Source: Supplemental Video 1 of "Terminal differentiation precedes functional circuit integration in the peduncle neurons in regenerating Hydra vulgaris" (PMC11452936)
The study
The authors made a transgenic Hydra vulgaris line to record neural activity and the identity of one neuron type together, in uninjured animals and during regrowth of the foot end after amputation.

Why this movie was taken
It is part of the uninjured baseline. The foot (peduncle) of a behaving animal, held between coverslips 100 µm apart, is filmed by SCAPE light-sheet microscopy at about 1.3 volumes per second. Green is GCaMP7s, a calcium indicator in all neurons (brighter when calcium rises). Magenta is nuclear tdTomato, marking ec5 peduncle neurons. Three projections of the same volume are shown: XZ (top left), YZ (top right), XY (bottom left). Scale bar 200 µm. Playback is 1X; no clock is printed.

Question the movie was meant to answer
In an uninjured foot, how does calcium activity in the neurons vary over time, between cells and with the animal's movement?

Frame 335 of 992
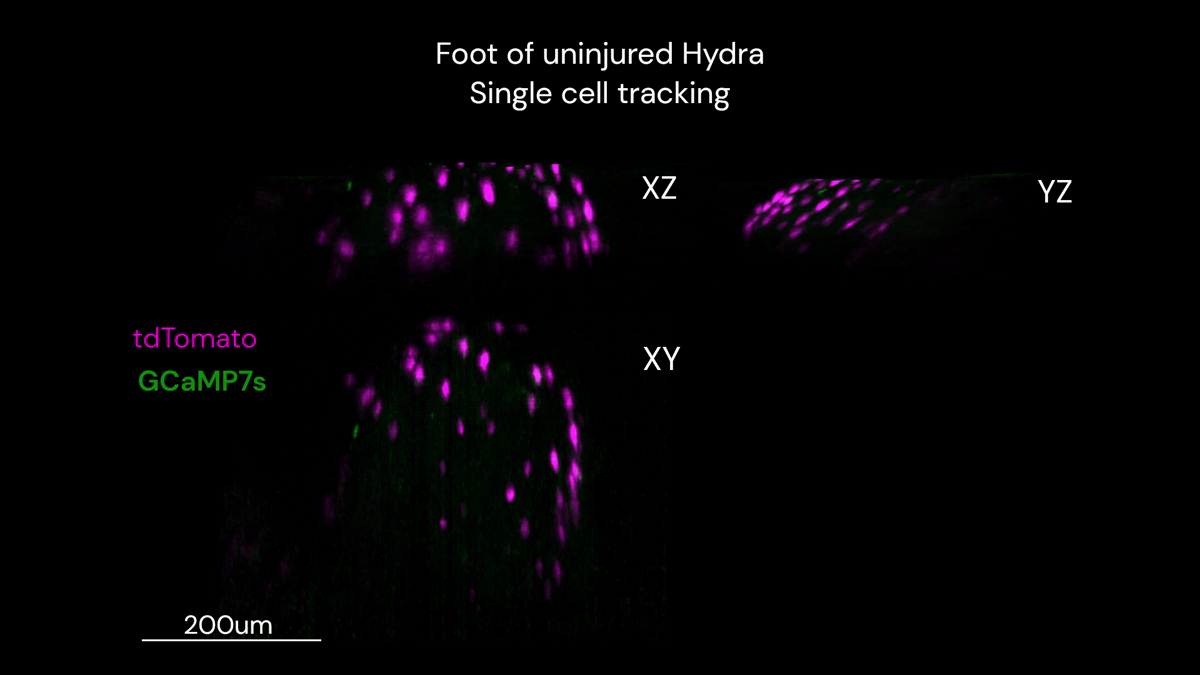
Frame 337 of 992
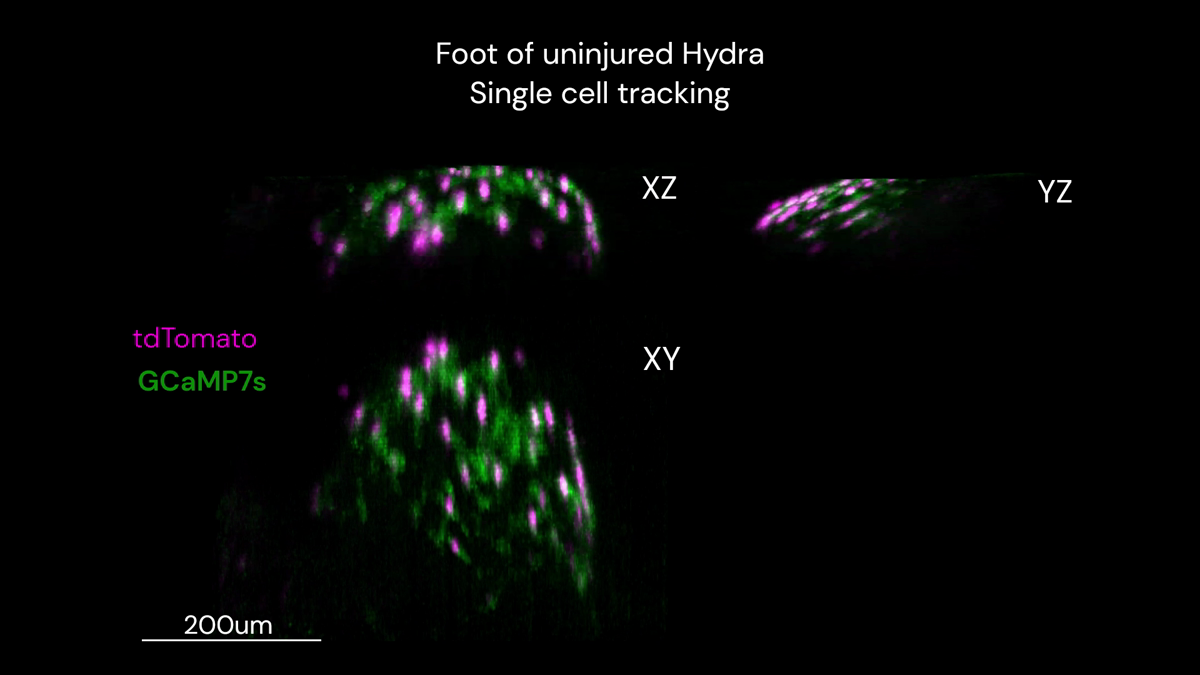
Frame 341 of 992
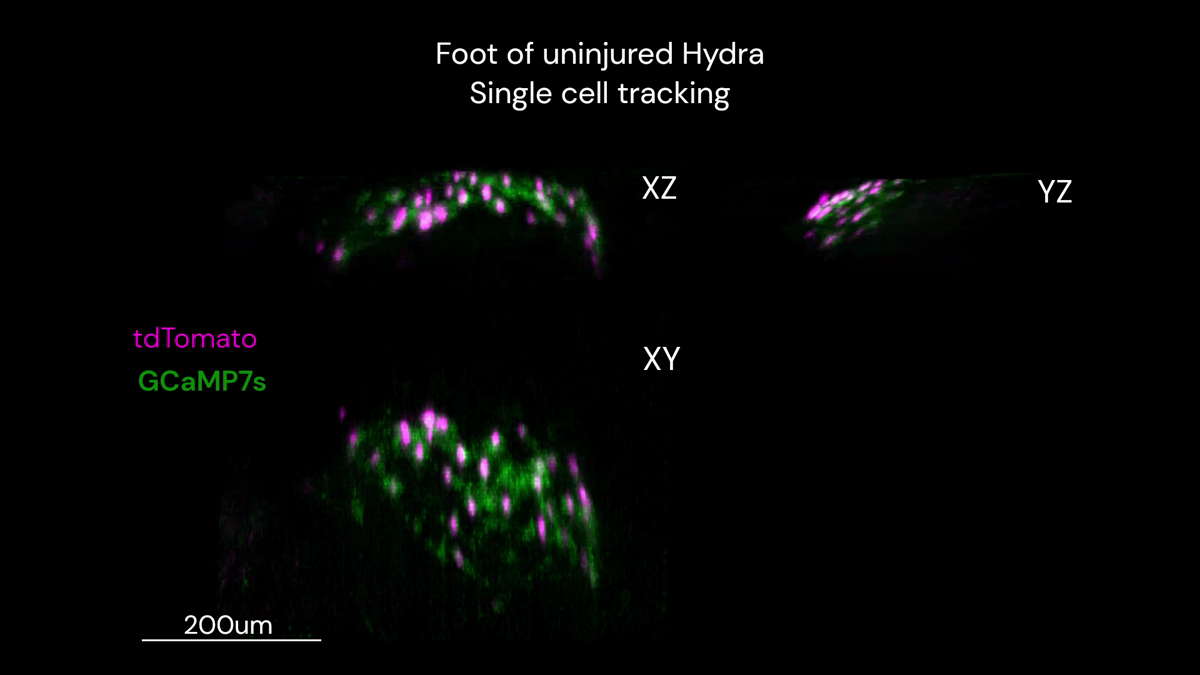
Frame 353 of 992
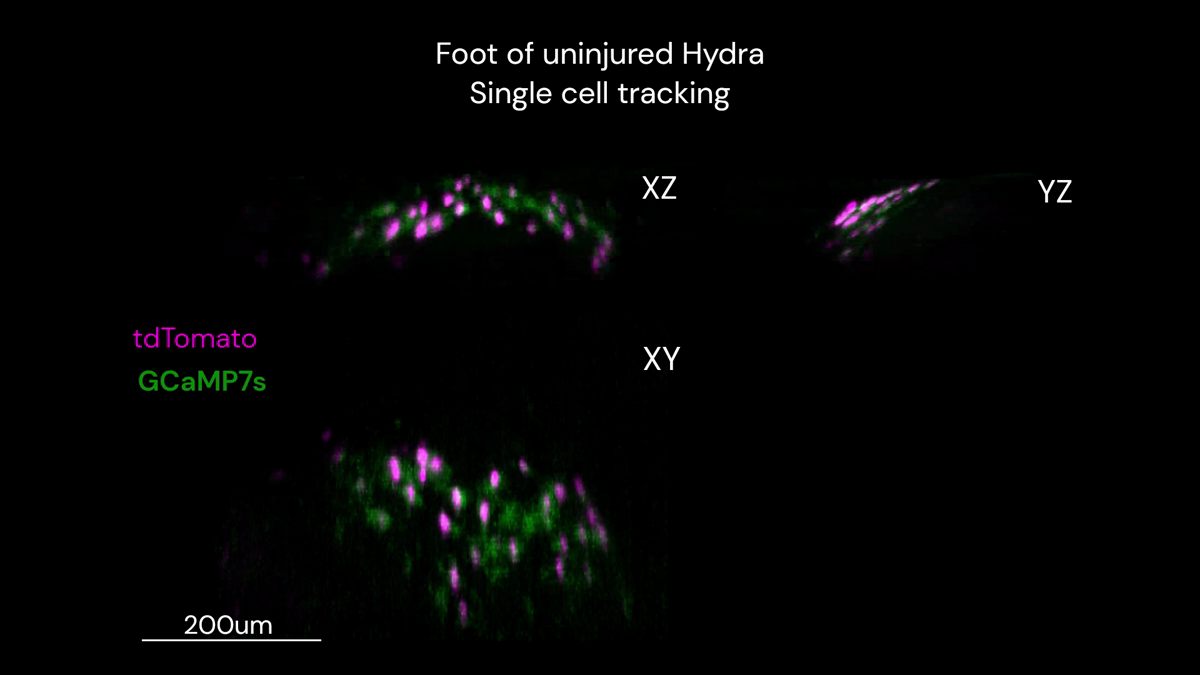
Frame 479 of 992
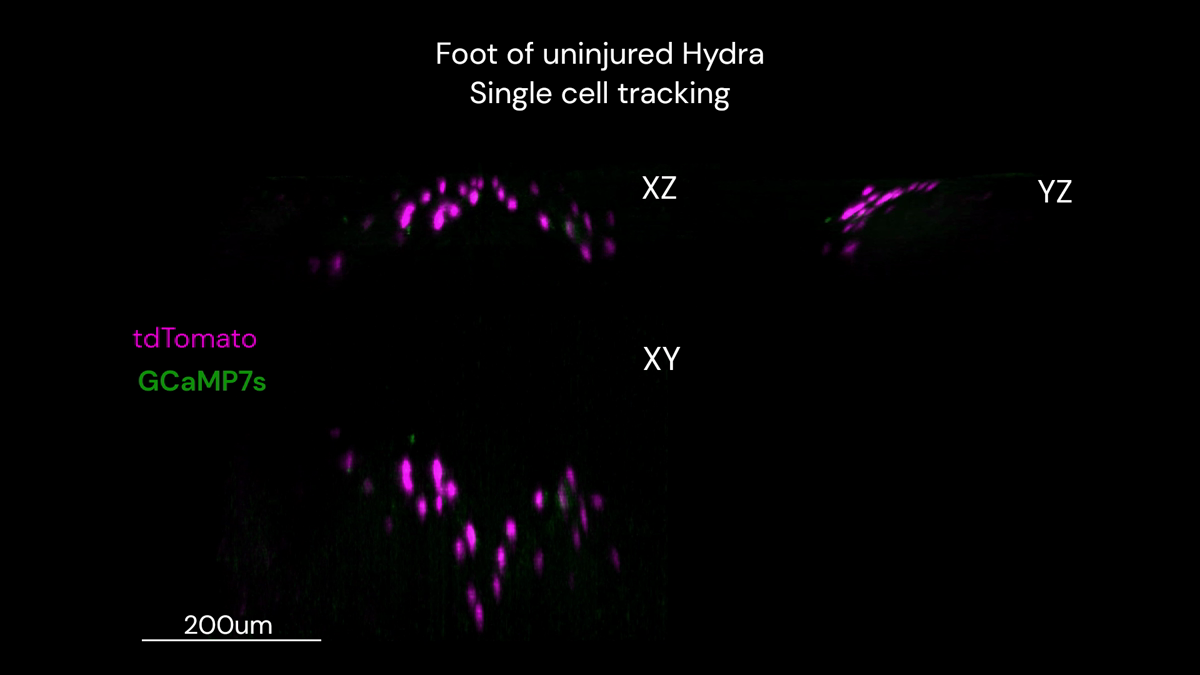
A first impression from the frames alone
A weak partial ec5 rise precedes both abrupt bursts. The notes record weak shared rises at about 325 and 749, each with a small retraction, 3-4 s before the net-wide jumps at 337 and 763; the frames confirm that 335 and 761 are nearly dark and 337 and 763 strongly lit. Similar weak rises at 205 and 271 led to no burst. A gap-junction-coupled net (known from other work) might be expected to fire all or none, so graded, partial recruitment is unexplained. It could be a subthreshold pacemaker event, feedback from stretch, or input from a non-ec5 cell. The claim that it predicts bursts rests on two cases.

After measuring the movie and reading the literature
Faint partial nerve flickers in the Hydra foot
In one resting Hydra foot, a faint shared brightening appeared over some nerve cells at least five times, and two of those five came a few seconds before the whole net fired, which is too few to say that the flickers predict or trigger it.

What cannot be settled comes first: one animal, two filmed burst onsets, and a projected movie. Cell identity, prediction and mechanism are untested.

What is seen is solid. In the quiet intervals, green over the ec5 nuclei steps up by about 2-5 grey levels within one volume at frames 205, 271, 325, 667 and 749 and then fades; the bursts at 337 and 763 add about 80. A scan of all 214 quiet volumes, blind to what followed, ranks these five clearest (z 4.5-10.5), with two marginal steps at 149 and 233. Red is flat at four of five and the frame is still at onset in three of five; 205 coincides with a bend and 667 with slow drift.

The events look partial. By a strict test 3-6 of 20-22 tracked nuclei rise, against at most one at dummy times, mostly on the right distal flank, with a central cell at 749. But a looser count reaches 9 of 17 cells at 749, the median cell rises slightly, and brighter cells rise more. A dim net-wide event is therefore a live alternative. Events at 271 and 325 share a pattern (r = 0.82), but 205 and 325 share little (0.33). Whether the same cells lead both bursts was not tested.

Whose calcium it is remains inferred. GCaMP is in all neurons, 21-38% of the changed pixels lie on nuclei, and 12% of contraction-active peduncle neurons lack the marker.

Two of five events come 4-5 volumes before a burst, 3-4 s at the stated rate; three of five led nowhere for 22-44 volumes. Random quiet volumes have an event in such a window 11-14% of the time, so both onsets having one has a chance of 1-2%. That window was chosen after the fact, so it is a hint only. At 325 and 749 calcium rises before the small retraction, against stretch feedback as their cause.

Video 2 is the same recording, and the regenerating movies have no comparable baseline. The paper stresses synchrony and does not mention these events; Fig. 2d shows small unmarked blips. Rhythmic potentials from the peduncle that control contraction bursts, and innexin-2-coupled pacemaker cells there, are already described, and ec5 firing was reported as nearly simultaneous. What is left is an optical glimpse, in one foot, of weak events in a known pacemaker region: a modest new case of a known kind.

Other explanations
1. Overlapping non-ec5 neurons or neurites (rhythmic-potential net or ec1A fibres), about 35%. For: GCaMP is pan-neuronal, 12% of contraction-active peduncle neurons lack tdTomato, and 62-79% of changed pixels are off nuclei. Against: nuclei rise more than ring (2.4-4.0 v 1.1-1.7), which may just be cell bodies generally. The burst puts an even larger share off nuclei (89%), so off-nucleus area alone does not decide.
2. A small net-wide event in which only bright cells pass the threshold, about 30%; compatible with rival 1 or ec5 origin. For: median cell rises, up to 9/17 cells exceed dG>3, dG tracks resting G at 3 of 5 events. Against: fractional change ranges from about 0 (or slightly negative) to about 0.45 between cells, and top cells differ between some events.
3. Depth motion, bleed-through or codec, about 7%. For: texture changes at 325 and 757, motion at 205 and 667, dG v red change r = 0.36 and 0.25 at 205 and 271. Against: red flat, no step outside the animal (one area is blank black and the other overlaps a label, so the control is weak).
4. Stretch feedback, about 8%. Against: calcium precedes displacement at 325 and 749. For: 205 coincides with bending and sampling is slow, so smaller stretches could be missed.
5. Chance proximity to bursts: not excluded with two onsets.

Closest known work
Nearest: PMC3882753 (opened at search terms). Innexin-2-coupled peduncle neurons act as a contraction pacemaker; it cites Passano and McCullough for rhythmic potentials arising in the peduncle and controlling contraction bursts. Same: peduncle events tied to burst timing. Left as new: only an optical, cell-scale view of weak events in this region, in one animal, with uncertain cell identity.
PMC8144215 (opened at search terms): ec1A and ec5 each fire almost simultaneously before contraction; shifts of 0.26-0.44 s between circuits under procaine; neck/tentacle-base neurons lead at onset; also a spike in the foot/body data without contraction. Differs: no weak ec5 subset seconds ahead in the passages seen.
PMC8324302 (opened at search terms): peduncle calcium spikes, some single pulses. Differs: full contraction pulses.
PMC10907378 (opened at search terms): similar dual label and single-neuron spike extraction; nothing on pre-burst events in the passages seen.
PMC7452734 (queried; no matching passages): contraction-burst imaging.
Passano and McCullough's originals and Dupre and Yuste 2017 were not opened.

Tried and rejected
Whole-field codec or laser step (control areas flat but weak). Depth or lateral motion (red ratio, frame shift; excluded best at 271, 325, 749, not at 205 or 667). Nuclear-mask comparison in Video 2 gave no values; only its whole-field green was usable. First traces of Videos 4-6 were contaminated by captions; the recrop still holds static overlay and gives no usable baseline. Volume-to-second conversion unresolved: Methods say 1.3 volumes/s, Fig. 2d implies about 1 volume/s. Following the same cells from the 205-325 group across the first burst to 667-749 was not done, so 'same cells lead both bursts' is untested.

